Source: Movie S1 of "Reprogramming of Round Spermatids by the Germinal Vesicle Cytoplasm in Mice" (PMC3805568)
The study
The authors inject mouse round spermatids into mature metaphase II oocytes and test whether pretreating the spermatids with a lysate of germinal vesicle (GV) stage oocyte cytoplasm, or co-injecting a GV oocyte nucleolus, affects embryo development.

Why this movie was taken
It illustrates a preparatory step, the micromanipulation of a fully grown GV oocyte (BDF1 mouse) intended to take out the whole GV before the cytoplasm is used for lysates. The medium is modified Hepes-CZB with dibutyryl cyclic AMP and cytochalasin B. It is a single transmitted-light view with no fluorescent marker; no clock, frame interval or scale bar is given. Many frames are duplicates. Unsure: a companion movie shows collection of nucleoli only, and the pipette sizes in the two captions look exchanged (about 5 µm here, 10-12 µm there; the methods give about 5 µm for nucleolus collection), so the pipette size, and possibly which procedure is shown, is uncertain.

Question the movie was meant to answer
How is the micromanipulation carried out, and what happens to the oocyte and its contents during it?

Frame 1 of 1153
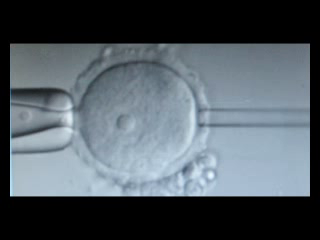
The system is a fully grown mouse oocyte arrested in prophase of meiosis I, with its chromosomes still enclosed in a large nucleus, the germinal vesicle (GV). The single round body left of the cell's centre is its nucleolus, which in fully grown oocytes is typically a compact, transcriptionally quiet, protein-rich sphere. The GV envelope around it is hard to make out here. Around the oocyte lies the zona pellucida, a glycoprotein coat, with a few probable cumulus cells still attached outside.

Normally, falling cAMP lets CDK1–cyclin B activate and the GV breaks down, mixing its contents into the cytoplasm. Dibutyryl cAMP in the medium blocks this, and cytochalasin B disrupts cortical actin so that the membrane should stretch rather than tear. The manipulation tests whether nuclear material can be withdrawn while the cytoplasm survives.

At this point the oocyte is intact: the nucleolus persists, the cytoplasm is evenly granular and the plasma membrane is continuous. A holding pipette grips the zona, while the opposite pipette's tip already sits in the zona, close to the membrane, which looks slightly flattened there. If the oocyte is about 75 µm wide, this pipette is roughly 10 µm across, favouring the 10–12 µm size over 5 µm, though that alone does not settle which procedure is shown.

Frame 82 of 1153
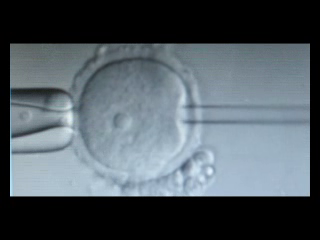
The oocyte is now being indented but not opened. The pipette tip works slowly through the zona, then, late in the interval, presses into the cell surface. The plasma membrane folds inward around the tip as a shallow dent with a continuous rim, and no cytoplasm escapes. This fits a cortex softened by cytochalasin B: with its actin network weakened, the membrane probably yields and drapes over the glass instead of being pierced.

The force also reaches the whole cell. The oocyte and zona shorten along the pipette axis, and the oocyte bulges slightly to one side, as expected if a nearly constant volume of cytoplasm is displaced. The zona's inward movement suggests it still grips the pipette shaft; whether a plug of zona was cut out cannot be seen.

The nucleolus stays round and shifts only slightly away from the tip, so the nuclear contents have been pushed along with the cytoplasm, not captured.

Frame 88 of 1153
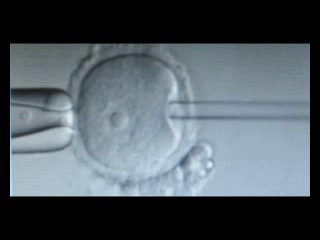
The oocyte surface keeps yielding without visibly opening. As the tip advances, the plasma membrane deepens from a shallow dent into a broad invagination, with its bright border still continuous across the pipette mouth. The fluid-filled space between membrane and zona widens on both sides of the shaft. That supports folding of a compliant membrane, as expected with cytochalasin B, rather than entry into the cytoplasm.

The zona behaves differently. It lags behind the tip at first, so the shaft is sliding through it, then is pulled inward more clearly in the last step, probably by friction at the puncture site.

The nucleolus drifts only about a quarter as far as the tip, in the same direction, and stays round. The displacement therefore fades with distance through the cytoplasm, which is pinned against the holding pipette, and the oocyte bulges further to one side. No nuclear material has been drawn toward the pipette, and the GV envelope is still not resolved, so its deformation cannot be judged.

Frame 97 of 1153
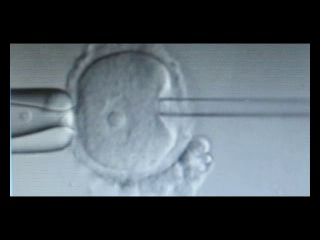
The oocyte's invagination deepens again, and its membrane still shows no clear sign of opening. After a pause, the tip makes one quick advance and then creeps, and the dent narrows from a broad bowl toward a funnel as the membrane is drawn taut to the pipette rim. This suggests the load is now concentrated at the rim. The membrane is harder to follow across the mouth than before, so a small breach cannot be excluded, but no granular cytoplasm has entered the shaft.

The zona near the puncture moves inward about two-thirds as far as the tip, consistent with friction on the glass. The nucleolus again shifts only about a quarter as far and stays round, so the cytoplasm between still absorbs most of the push.

Beside the nucleolus, on the side facing away from the pipette, a pale curved line has become clearer. It may be part of the GV envelope, folded or brought into focus by compression, but a cytoplasmic crease would look similar.

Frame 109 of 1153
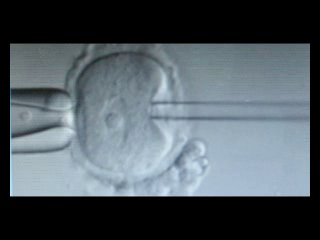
The oocyte is still being indented rather than visibly entered. The plasma membrane follows the steadily advancing tip into a deeper funnel, and a faint pale border now lies across or just ahead of the mouth. This weakens the earlier suspicion of a small breach, although a fine tear would not be resolved. The shaft contains no granular cytoplasm, so suction has not visibly captured anything.

The pipette also shifts sideways, bringing its axis closer to the nucleolus. The operator is probably aiming at the GV.

The nucleolus moves away from the tip by only about a third of the tip's advance, so the cytoplasm between them is compressed or displaced sideways. It remains round, though its outline is fainter, probably because it has moved slightly out of focus. Fine curved lines on both sides of it are more noticeable and could mark a deformed GV envelope, but folds in the strained cytoplasm remain possible. The zona is still dragged inward near the puncture.

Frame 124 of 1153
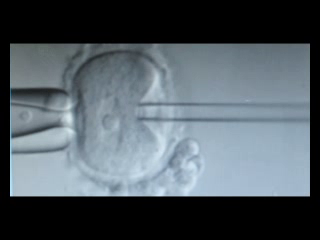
The oocyte is still stretching around the pipette rather than admitting it. As the tip advances, slowly at first and then faster, the invagination deepens and its walls straighten into a taut cone running from the rim to the oocyte's shoulders. Membrane under rising tension would take this shape, with the weakened cortex probably letting it unfold and slide inward from the sides.

Fine lines now cross the pipette just inside its mouth. They could be membrane beginning to bow into the opening, perhaps under light suction, but the glass rim would look similar. No granular cytoplasm fills the shaft, so there is still no clear sign of breach.

The nucleolus stays round and moves only about a quarter as far as the tip. Part of that is probably whole-cell movement, because the oocyte and zona are pressed further against the holding pipette. The gap between tip and nucleolus is therefore closing, bringing the tip toward the GV, whose envelope remains unresolved.

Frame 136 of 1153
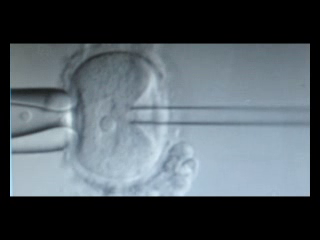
The oocyte still stretches around the pipette without visibly opening. The tip's advance slows over the interval while it drifts sideways, bringing the mouth almost into line with the nucleolus. The membrane walls stay taut as the cone deepens, and a faint pale border now lies slightly ahead of the mouth. The fine lines inside the opening have faded, which weakens my suggestion that membrane was bowing into it under suction. No granular cytoplasm has entered the shaft.

The zona at the puncture moves inward nearly as far as the tip, so friction is dragging the coat along and the shaft slides through it very little here.

The nucleolus moves only about a quarter as far, remains round and looks sharper, probably from a small focus change. The cytoplasm between it and the membrane is therefore thinning, probably squeezed sideways into the two lobes flanking the pipette. The tip is probably close to the GV, but the envelope remains unresolved and contact cannot be claimed.

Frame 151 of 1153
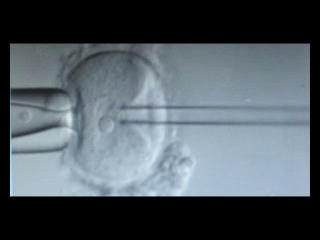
The oocyte now wraps around the pipette instead of only forming a taut cone at its rim. As the tip advances in short steps with a pause between them, the membrane walls meet the shaft increasingly far behind the mouth, and the lobes on either side close in around the glass. Either the membrane has been pushed into a narrow sleeve, as a cytochalasin-softened cortex would allow, or the rim has slipped through it. A faint border persists at the mouth and no granular cytoplasm has entered the shaft, so I favour a sleeve, but a breach cannot be excluded.

The zona moves inward much less than the tip, so the shaft is sliding through it again.

The nucleolus shifts by only about an eighth of the tip's advance and stays round, so the gap between them more than halves. Curved lines flanking it are clearer, as a compressed GV envelope might appear, though cytoplasmic folds remain possible. The tip is probably at or near the GV, but nothing has been captured.

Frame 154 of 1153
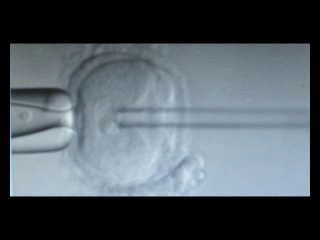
The oocyte and its zona are caught in the act of springing back along the pipette. This frame superimposes two states: the indented cell, with its cone walls and flattened face against the holding pipette, and a rounder, recoiled outline. The attached cumulus cells and the zona at the puncture have jumped outward, while the tip stays deep. Elastic strain stored during the push is therefore being released within about one frame step. Either the stretched membrane gave way at the rim, perhaps after a piezo pulse, or the zona lost its frictional grip and slid back along the shaft.

Because the states are blended, the fainter cone walls and blurred nucleolus do not show a gradual loss of the funnel. The speed of the recoil still weakens my preference for an intact sleeve and makes a breach more plausible, but the tear itself is not visible.

The nucleolus now lies almost against the mouth, so the tip is probably at or within the GV region. The envelope remains unresolved, and no nucleolus or granular cytoplasm has visibly entered the shaft.

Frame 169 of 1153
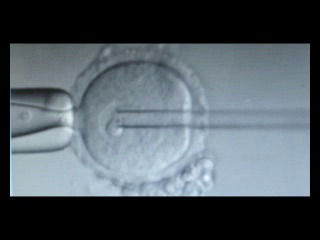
The oocyte has relaxed around the pipette, and its plasma membrane has most likely been breached. In the first step of the interval, the funnel walls vanish and the oocyte snaps back to a rounder outline, flattened where the shaft enters, while the tip stays deep beside the nucleolus. Refocusing sharpens the view but would not explain such recoil. My earlier alternative, the zona merely losing its grip, now looks insufficient, although a very thin membrane sleeve against the glass could go unseen.

After the snap the cell keeps recoiling more slowly. Its entry face and the zona slide outward along the shaft by roughly 5 µm more, as expected of a viscoelastic cytoplasm and coat giving up the remaining strain. No cytoplasm leaks into the space beneath the zona, so the membrane probably seals closely around the shaft, helped by the cytochalasin-softened cortex.

The nucleolus is still compact and rests against one side of the mouth, offset from its centre. Small granules become visible just inside the opening, perhaps drawn in by gentle suction, but the nucleolus has not entered. A pale arc around its far side could be the GV envelope; whether that envelope is intact cannot be told.

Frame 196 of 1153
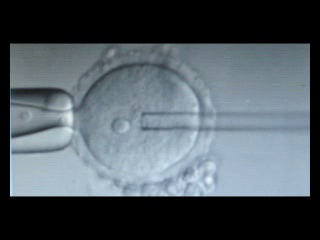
The oocyte keeps its nucleolus while the pipette withdraws steadily, still inside the cell outline, so contact with the mouth has not become capture. The nucleolus follows for only about a quarter of the tip's retreat, mostly early, then separates from the rim, still compact and round. Cytoplasmic recoil, drag or brief suction could explain that small shift. The granules I took as drawn into the mouth now appear as a small cluster just outside it, so they were released or only overlapped it.

The flattened entry face becomes rounded as the membrane and zona move outward, less than half as far as the tip. Friction with the glass probably adds to elastic recovery. The membrane crosses the shaft without a funnel and no cytoplasm leaks, consistent with a breach sealed closely around the pipette, although a thin sleeve remains possible.

The pale arc around the nucleolus fades, so the GV envelope's position and integrity remain unknown. The operator is probably repositioning before aspiration.

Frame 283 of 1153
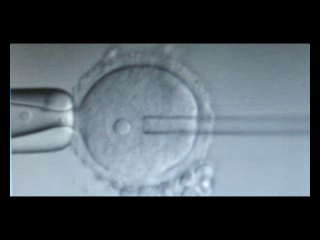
The oocyte still keeps its nucleolus, but the pipette has probably begun to draw on the cell. After the tip finishes a small withdrawal and hovers, a faint front leaves the mouth about midway through the interval (near frame 240) and travels some 15-20 µm up the bore, while the glass itself moves only a few micrometres. Gentle suction is the likeliest cause. What follows the front, cytoplasm or nucleoplasm, cannot be told.

The operator, probably re-aiming, also shifts the pipette sideways and slightly inward, bringing its axis closer to the nucleolus. The zona and attached cumulus cells shift sideways with the shaft and the nucleolus follows a little, so the zona's grip on the glass probably transmits the push. The nucleolus shows no clear pull toward the mouth yet, and the gap between them ends about as wide as it began. The membrane crosses the shaft without a new funnel and no cytoplasm leaks, again consistent with a closely sealed breach.

The nucleolus is sharper and the granule cluster beside the mouth fades, fitting a focus change. A smoother zone with a faint, partial ring surrounds the nucleolus and may be nucleoplasm within the GV, though optical fringing could contribute.

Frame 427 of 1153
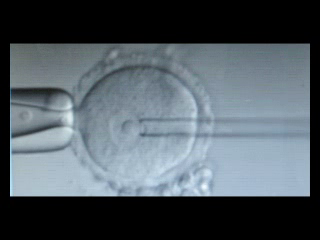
The oocyte's nucleolus is now being drawn to the pipette mouth by suction that was already running. The faint front inside the bore advances a further 35 µm or so, passing the level of the plasma membrane and then the zona, well before the nucleolus responds. The nucleolus creeps at first, then speeds up late in the interval while the tip is almost stationary. It moves opposite to the tip's small advance, so pushing cannot explain it, and the oocyte outline barely changes, so the cell is not carrying it. The delay suggests the pipette first took in softer material, cytoplasm or nucleoplasm. The nucleolus almost touches the mouth, fainter but still roughly round, and has not entered.

The pale ring around it is clearer, and its far side stays nearly in place as the nucleolus leaves it. This weakens optical fringing; the ring is probably the GV envelope, at about a quarter of the oocyte's diameter a plausible size. The nucleolus would then be sliding through nucleoplasm, with the mouth against or inside the GV.

A curved line persists just inside the mouth. It could be envelope bulging in, but the glass rim is as likely, so a breach of the GV is not established. No cytoplasm leaks at the entry site.

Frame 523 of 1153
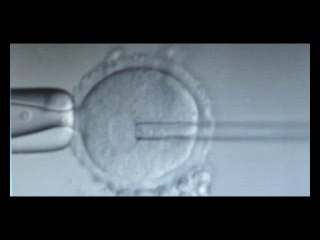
The oocyte has lost its nucleolus to the pipette, while most of the germinal vesicle (GV) appears to remain in the cell. The nucleolus is about 11 µm across and wider than the bore, so it must deform: its rear edge creeps toward the mouth for most of the interval, the last part outside narrows to a blunt point, and this slips in by about frame 505. The tip advances much less than the nucleolus travels the other way, and the oocyte outline barely changes, so sustained suction is the likely cause.

As the nucleolus begins to enter, a bright front starts up the bore and reaches the level of the plasma membrane by about frame 510, roughly 30 µm from the mouth. That is further than an intact nucleolus squeezed into the bore should extend, so it was probably drawn out, or pushed nucleoplasm ahead of it. Granular material follows.

A smooth, granule-free zone stays ahead of the mouth, its far edge nearly fixed, strengthening its identification as nucleoplasm within the GV. The envelope has therefore probably opened at the mouth, although part of it could have been drawn in around the nucleolus. The line inside the mouth persists, so it is more likely the glass rim. This could be nucleolus collection or the first stage of removing the whole GV.

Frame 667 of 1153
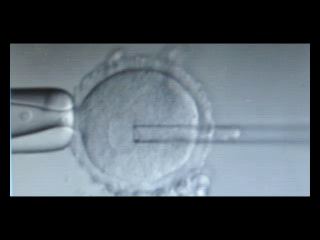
The oocyte keeps giving up material to slow, steady suction. Bright granules, followed by a fainter granular column, pass up the shaft beyond the plasma membrane and then the zona, while the tip only creeps inward and drifts slightly sideways. These are the first clearly granular contents to leave the cell outline. The leading bright body emerges small and becomes brighter as it moves outward. It appears to continue the front that started up the bore as the nucleolus began to enter, although it is hidden where it crosses the membrane and zona. It is therefore probably nucleolar material drawn out in the bore, though nucleoplasm or cytoplasm taken in with it remains possible.

The smooth zone ahead of the mouth persists. Its far edge hardly moves, and its slight narrowing largely matches the tip's advance, so the germinal vesicle (GV) has not clearly collapsed or been swallowed. The mouth may be drawing nucleoplasm, surrounding cytoplasm or both. Continued suction after the nucleolus entered fits an attempt on the whole GV, but could equally be withdrawal of the captured nucleolus up the pipette.

The oocyte stays round and nothing leaks at the entry site, so the membrane probably still seals around the glass.

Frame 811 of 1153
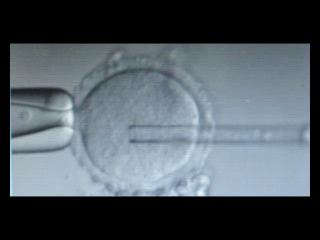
The oocyte's nucleolus is probably being carried away up the pipette, ahead of a column of granular contents. At the front, the bright end of the column rounds into a compact body almost as wide as the bore, then pulls clear of the granules and moves toward the edge of the view. The nucleolus was the last large body seen to enter, and a drawn-out viscous body would round up in this way. A cytoplasmic or membrane-bound droplet remains possible.

The body creeps at first, then more than doubles its speed and keeps it, while the tip hardly moves, so suction has probably increased. The trailing granules move more slowly, perhaps retarded near the glass.

Soon after this speed-up, the far edge of the germinal vesicle's (GV) smooth zone starts moving toward the stationary mouth, and the zone shrinks in depth from about 16 to 11 µm. Its texture becomes as granular as the surrounding cytoplasm, while the oocyte's rim stays as sharp as before, so loss of focus is an unlikely explanation. Nucleoplasm is probably draining into the pipette and the envelope collapsing, with cytoplasm closing in behind; no intact GV is seen passing up the shaft. The oocyte stays round without visible leakage, so the loss is small relative to its volume.

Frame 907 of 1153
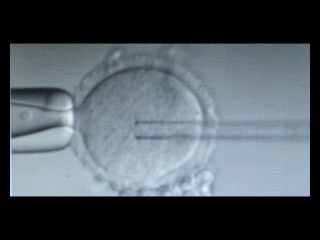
The oocyte has probably given up its nucleolus for good, and the rest of its germinal vesicle (GV) now appears to follow. The compact body passes out of view early in the interval. The far boundary of the smooth zone, already moving toward the mouth, fades but keeps closing on it until no zone is left near frame 905, with streaky granular cytoplasm filling in behind. Emptying of the GV into the pipette explains this better than a focus change, although the faint boundary is uncertain late and envelope fragments or chromatin could remain. No intact GV has been seen in the shaft.

The granules in the shaft travel steadily until about frame 868, then stop and slip back by 1 or 2 µm as the pipette begins a stepwise withdrawal with a slight sideways shift, before creeping outward again. Suction was therefore probably eased or briefly reversed before the tip leaves the cell, perhaps with some pressure relief as the glass moved.

The plasma membrane and zona at the entry site move outward by about half the tip's retreat or more, and the oocyte lengthens slightly from the holding pipette. Both therefore still seem to cling to the glass. No cytoplasm leaks, but survival after the tip leaves remains untested.

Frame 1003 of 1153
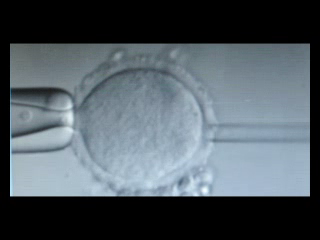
The oocyte has closed behind the departing pipette, so its surface appears to have survived the loss of its nucleolus. The tip retreats slowly at first, faster through the outer cytoplasm, then clears the plasma membrane and stops within the zona. The membrane is left as a smooth, continuous curve, with no obvious leak or tether, although a fine strand would not be resolved. Other cells patch such holes by calcium-triggered membrane fusion; here, cytochalasin-softened cortex and low tension probably also let the edges meet quickly. A breach that resealed fits better than a surviving sleeve, since no membrane bridge is pulled out, but one could have pinched off unseen.

Membrane and zona hardly follow the tip, so the clinging I noted earlier has given way to sliding.

Granular cytoplasm fills the pipette's track and the former germinal vesicle (GV) site. This strengthens the case that the GV is gone or collapsed, but not that it left whole; residual nucleoplasm, chromatin or envelope could remain. Longer-term viability is untested.

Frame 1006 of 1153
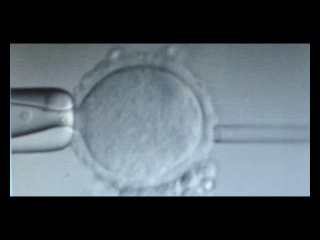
The oocyte is released from the pipette. As the tip slips out to the outer edge of the zona pellucida, the egg and its coat swing as one unit in a single quick step and then stay still. The attached cumulus cells on opposite sides move in different directions, so this is a slight rotation plus a small shift, with the holding pipette probably acting as the pivot. The tip itself moves only a short way, so the likely cause is release of sideways strain that built up when the operator shifted the shaft earlier while the zona still gripped it.

The plasma membrane stays smooth through this jolt, with no tether to the glass and no cytoplasm escaping beneath the zona. That supports a resealed surface, though a fine defect would be missed. The zona, an extracellular glycoprotein matrix, cannot reseal as a membrane does, so a hole probably remains, but none is resolved.

The cytoplasm remains granular, with no nucleolus or recognisable germinal vesicle.

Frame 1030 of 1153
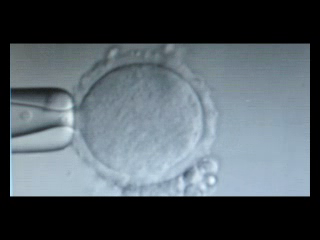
The oocyte is now fully free of the injection pipette and holds its shape unaided. As the tip clears the outer zona, the egg and its coat turn a little further, the attached cumulus cells on opposite sides again moving in different directions, then settle while the pipette pauses and leaves the view. The earlier jolt therefore did not release all the strain; the last grip was probably friction where glass touched the zona.

The plasma membrane stays smooth and nearly round, with a clear fluid gap beneath the zona. No tether follows the glass and no cytoplasm escapes, so the reseal no longer depends on a pipette plugging the zona. The oocyte's width barely changes, so little volume was lost. The zona probably keeps a hole, though none is resolved.

The cytoplasm is evenly granular, with no nucleolus or recognisable germinal vesicle. Nucleolus removal is well supported; complete removal of chromatin and envelope is not, because neither can be identified without a label.

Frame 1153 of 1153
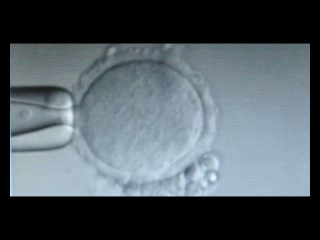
The oocyte did not visibly change after the pipette left. It stays nearly round, with an evenly granular cytoplasm and a continuous plasma membrane. The fluid gap beneath the zona neither fills with cytoplasm nor narrows, and the slight late shift carries the holding pipette along too, so it is not a cell response. An open membrane would probably let the cell swell, leak or lose contrast, so this stability strengthens the case for a resealed surface. With no clock, it shows only short-term survival; a slow leak or later lysis is not excluded.

No nucleolus or smooth nuclear zone reappears, which makes it less likely that a brief disturbance had merely hidden the germinal vesicle (GV), although material outside the focal plane could be missed. The oocyte has therefore survived entry, aspiration of its nucleolus and withdrawal. Whether its chromatin and the GV envelope left too, as whole-GV removal requires, remains unproven without a DNA or envelope label.

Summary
A fully grown GV oocyte holds its nucleolus inside a large nucleus. Dibutyryl cAMP should block GV breakdown, and cytochalasin B should soften the actin cortex. With no clock, times are frame numbers. From frames 1 to 151 the pipette crosses the zona and the plasma membrane folds deeply around it without visibly opening, while the zona is dragged inward and the nucleolus is displaced. At 151–155 the oocyte snaps back with the tip still deep, then relaxes more slowly, most likely because the membrane was breached and closed around the glass. After repositioning, inflow into the bore begins near 240. The nucleolus is drawn to the mouth (by 427) and squeezes inside (by about 505). Granules pass up the shaft, led by a body that rounds up and is probably the nucleolus (593–811). Suction strengthens near 740, and from about 760 the smooth zone, probably nucleoplasm, shrinks onto the mouth until none is left near 905. The tip clears the membrane by 1003, and the oocyte stays round and free of visible leakage to 1153.

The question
The movie answers this largely. The manipulation is clear: the oocyte is held by suction, indented through its zona (82–151), probably breached (151–155), aspirated (about 240–907) and released (1003–1030), surviving at least briefly (1153). The nucleolus visibly enters the pipette and never reappears in the cell. The GV is not seen to leave as one intact body; it appears to go piecemeal, nucleolus first (by 505), then the smooth zone (760–905). Companion Movie S2 is a useful contrast: a narrower pipette, about 6 µm by the same scaling against roughly 10 µm here, takes the nucleolus and leaves a smooth round zone in the oocyte after withdrawal. This movie therefore fits whole-GV removal better than nucleolus collection, and the caption sizes were probably exchanged. Chromatin and envelope are unlabelled, so complete removal is not proven.

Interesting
1. The nucleolus slides through a smooth zone whose far edge hardly moves (365–505), starting only well after inflow begins near 240, and deforms as it enters. It may be only weakly tethered within the nucleoplasm and viscous rather than rigid, although chromatin could have come with it. I am moderately sure of the sliding and deformation, less of the tethering. Live DNA and lamin labels would show whether perinucleolar chromatin detaches or follows.

2. The smooth zone outlasts nucleolus capture, then shrinks toward the mouth once suction increases (760–905). The GV probably drained into the pipette and collapsed; how much nucleoplasm mixed with the cytoplasm instead would matter for a lysate made from it. Confidence is moderate: the rim stays sharp, so defocus is unlikely, but the boundary is faint after about 845. A nuclear-localised fluorescent protein with an envelope marker, imaged in 3D, would test this.

3. The oocyte surface closes behind a wide pipette without visible leakage, despite cytochalasin B (1003–1153). Resealing may need little intact cortical actin, with low tension helping. I am fairly sure of closure, unsure of mechanism. An impermeant dye added before or after withdrawal, with calcium or cytochalasin varied, would time the seal and test its requirements.

